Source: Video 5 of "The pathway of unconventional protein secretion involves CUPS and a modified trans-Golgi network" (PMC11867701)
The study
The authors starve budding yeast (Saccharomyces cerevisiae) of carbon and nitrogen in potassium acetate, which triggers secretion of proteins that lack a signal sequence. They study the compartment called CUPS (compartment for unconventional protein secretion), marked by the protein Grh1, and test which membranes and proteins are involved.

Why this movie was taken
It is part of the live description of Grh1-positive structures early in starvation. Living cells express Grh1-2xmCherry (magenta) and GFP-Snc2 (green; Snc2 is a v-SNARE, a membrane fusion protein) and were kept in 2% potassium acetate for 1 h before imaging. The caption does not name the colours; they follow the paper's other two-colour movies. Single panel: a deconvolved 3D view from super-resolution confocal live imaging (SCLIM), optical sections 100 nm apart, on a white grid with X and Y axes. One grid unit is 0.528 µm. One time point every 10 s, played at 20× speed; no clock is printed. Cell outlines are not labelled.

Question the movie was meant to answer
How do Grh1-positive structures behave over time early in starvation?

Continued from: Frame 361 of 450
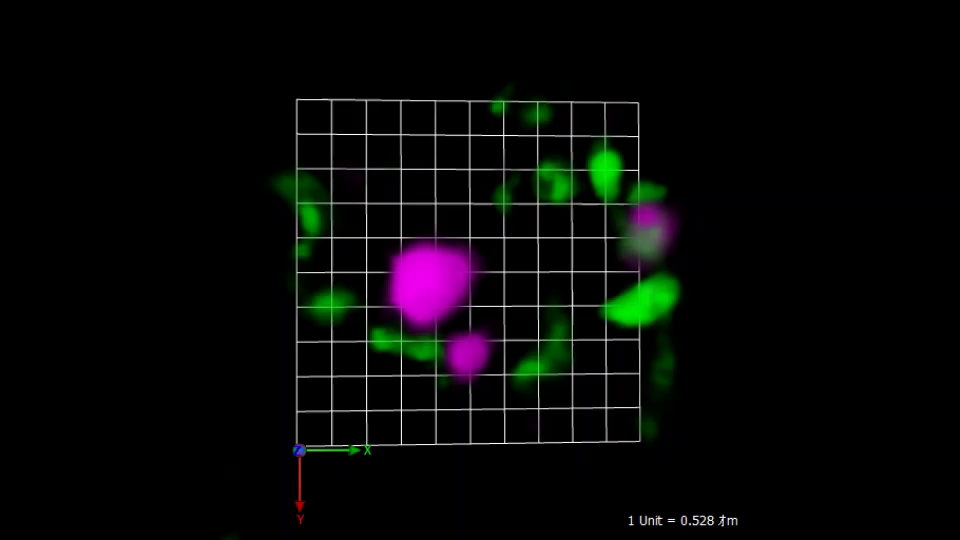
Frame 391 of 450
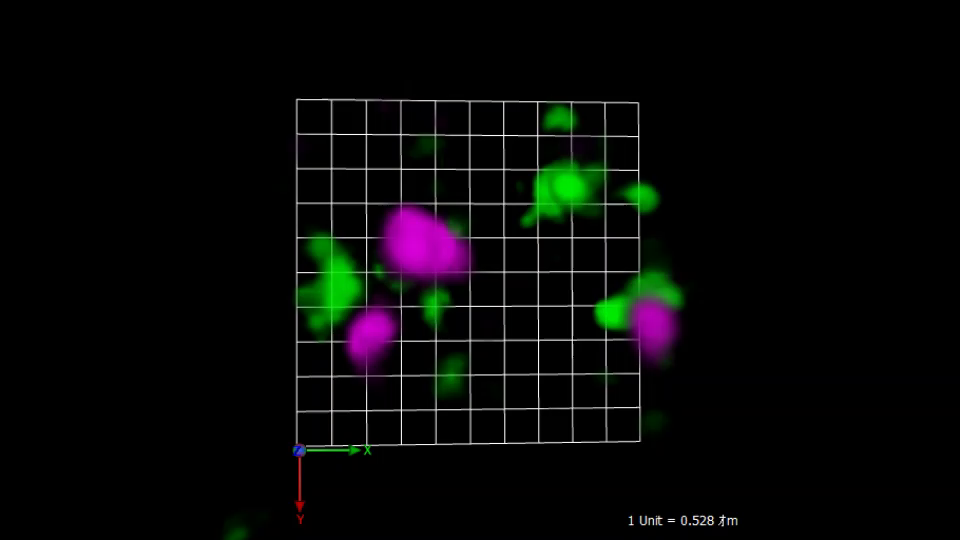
The large Grh1 body is persisting but not fully consolidated, so complete fusion now looks less likely than tight packing of units that keep their identity. It moved about 0.6 µm and remains about 1.4 µm long, but is dimmer, with a faint seam between two unequal lobes. Partial separation or rotation could expose such a boundary. The smaller body, if the same one, moved about 1.5 µm and elongated. Their centres are now about 1.7 µm apart, with a clear gap, so the tether I favoured has either loosened or was only shared confinement.

The distant Grh1 body with broad Snc2 overlap has gone; one about 1.6 µm away, perhaps the same, meets Snc2 only along an edge. That favours brief apposition or stacking in depth over lasting membrane mixing.

The Snc2 rod has gone, while a body about 1.6 µm long now lies beside the smaller Grh1 structure. Another Snc2 cluster has formed around a bright core where the ring-like body was, consistent with endosomal membranes gathering or fusing.

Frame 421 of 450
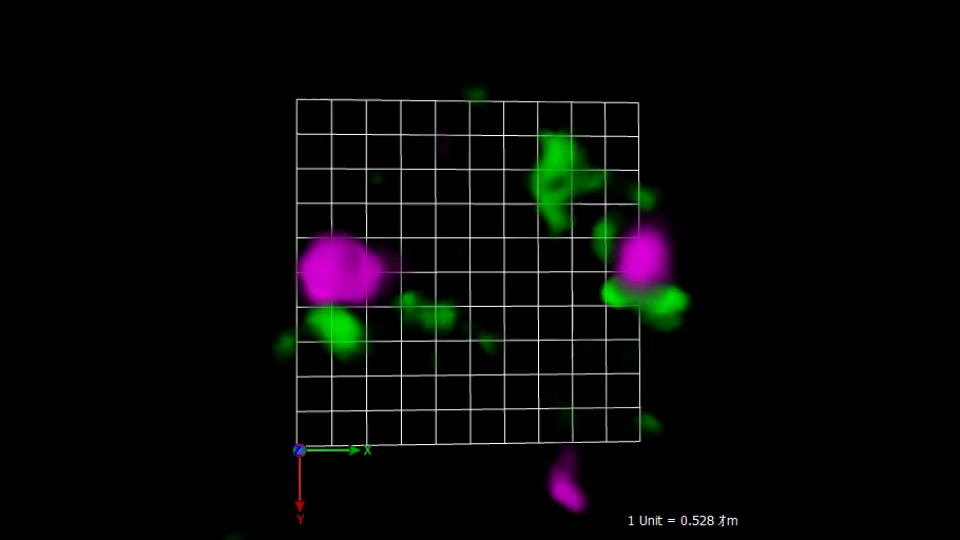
The large Grh1 compartment persists as a cluster of units, with no sign that it took in its smaller neighbour. It moved about 1.3 µm, and the smaller body, last seen about 1.1 µm from this new position, is gone. Yet the large body is still about 1.3 µm across and its signal rose by only about 4%, whereas the missing neighbour would have added about 40%. The neighbour more likely moved out of view in depth or dispersed. Internal lobes and a dimmer patch still favour tight packing over one fused membrane, and its size, kept over three time points, suggests a more durable assembly than the earlier clusters.

The Snc2 body that lay here is now shorter and sits directly beneath the Grh1 cluster, probably displaced or remodelled. The distant Grh1 body has shifted about 1 µm to the other side of its Snc2 group, where a Snc2 arc cups it. If it is the same body, this pairing persists while its contact surface changes, again with little overlap. An elongated Grh1 body has appeared elsewhere, too far away to be linked confidently to the missing partner.

The upper Snc2 cluster has lost its bright core and become a branched body with a small gap, consistent with continued endosomal remodelling.

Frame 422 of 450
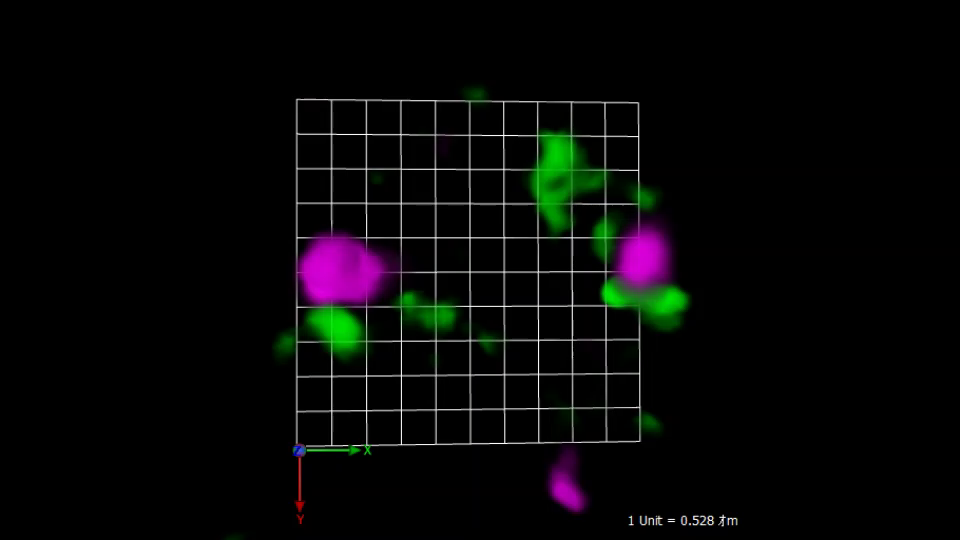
Neither the Grh1 nor the Snc2 membranes changed, because this is the same moment shown again. The large Grh1 cluster keeps its lobes above the Snc2 body, the distant Grh1 body still sits in its Snc2 arc, and the branched Snc2 body keeps its small gap. Each earlier time point was likewise held for 30 movie frames before the membranes jumped to their next arrangement.

The stillness therefore says nothing about whether the Grh1 cluster is durable or its Snc2 contacts are stable. It also adds nothing on where the smaller Grh1 partner went.

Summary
About 1 h into starvation, yeast Grh1 membranes are mobile, separate structures that meet and part, while Snc2-bearing membranes, probably endosomal and late Golgi, remodel around them. The movie holds 15 time points, each shown for 30 frames; at the stated 10 s interval it spans 140 s. (Reading the stated 20× at 30 frames per second would double these times.) At the start, one Grh1 body of about 1 µm had a smaller neighbour and faint puncta. By 40 s (frame 121), about six clear bodies lay dispersed, moving up to a micrometre or so per time point. A lobed Grh1 cluster was in view by 70 s and, with a neighbour, became one large body by 80 s (frames 211–241), which probably separated by 90 s (frame 271). From 110 s (frame 331) a larger Grh1 body changed shape and stayed about 1.3–1.5 µm across to 140 s (frame 421). Grh1 signal in view nearly halved or more than doubled between some time points, so bodies also entered and left in depth. Overall it about doubled, while Snc2 signal fell by half; bleaching could explain part of the fall, not the rise. Identity between time points is inferred.

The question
The movie answers partly. Most Grh1 structures here are not fixed: they move, change shape, and appear to associate and separate. Dispersal is clear in frames 61–121. The best-supported joining is in frames 211–241, where the combined Grh1 signal was conserved; separation in frame 271 left about a third of it unaccounted for. The longer-lasting cluster of frames 361–421 could mean larger CUPS are assembled from smaller units, but its partner's disappearance added no signal to it. Sampling every 10 s, a single projected view and missing cell outlines leave true fusion and fission unproven. In another movie of this strain at 1 h, a large Grh1 body stayed nearly in place, so mobility differs between structures. Frame 422 repeats the time point of 421. Snc2 contacts were mostly short and at edges, so stable mixing is not supported.

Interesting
First, the largest Grh1 body keeps internal lobes and seams (frames 391–422). It may be a cluster of small membranes: electron microscopy has shown immature CUPS as clusters of vesicles and tubules (PMC4868542). I am moderately confident of the lobes, less of their cause. Photobleaching or photoconverting one lobe would test continuity; correlative electron microscopy would show the membranes.

Second, Snc2 membranes repeatedly lie beside Grh1 bodies with little mixing (frames 241, 331, 361, 421). Crowding may be enough: about half of Grh1 bodies lie next to Snc2, no more than when Grh1 and Snc2 from different time points are paired. Specific contact sites are thus not supported in projection, though rare ones could be missed. 3D distances, faster imaging and a proximity reporter would help.

Third, Snc2 membrane occupies the same region at all 15 time points, despite constant shape change, while Grh1 bodies come and go. It could be an endosomal hub or a polarised site. I am fairly sure of the persistence, unsure of its identity. Cell-outline, late Golgi and endosome markers would identify it; depolymerising actin would test whether actin holds it there.

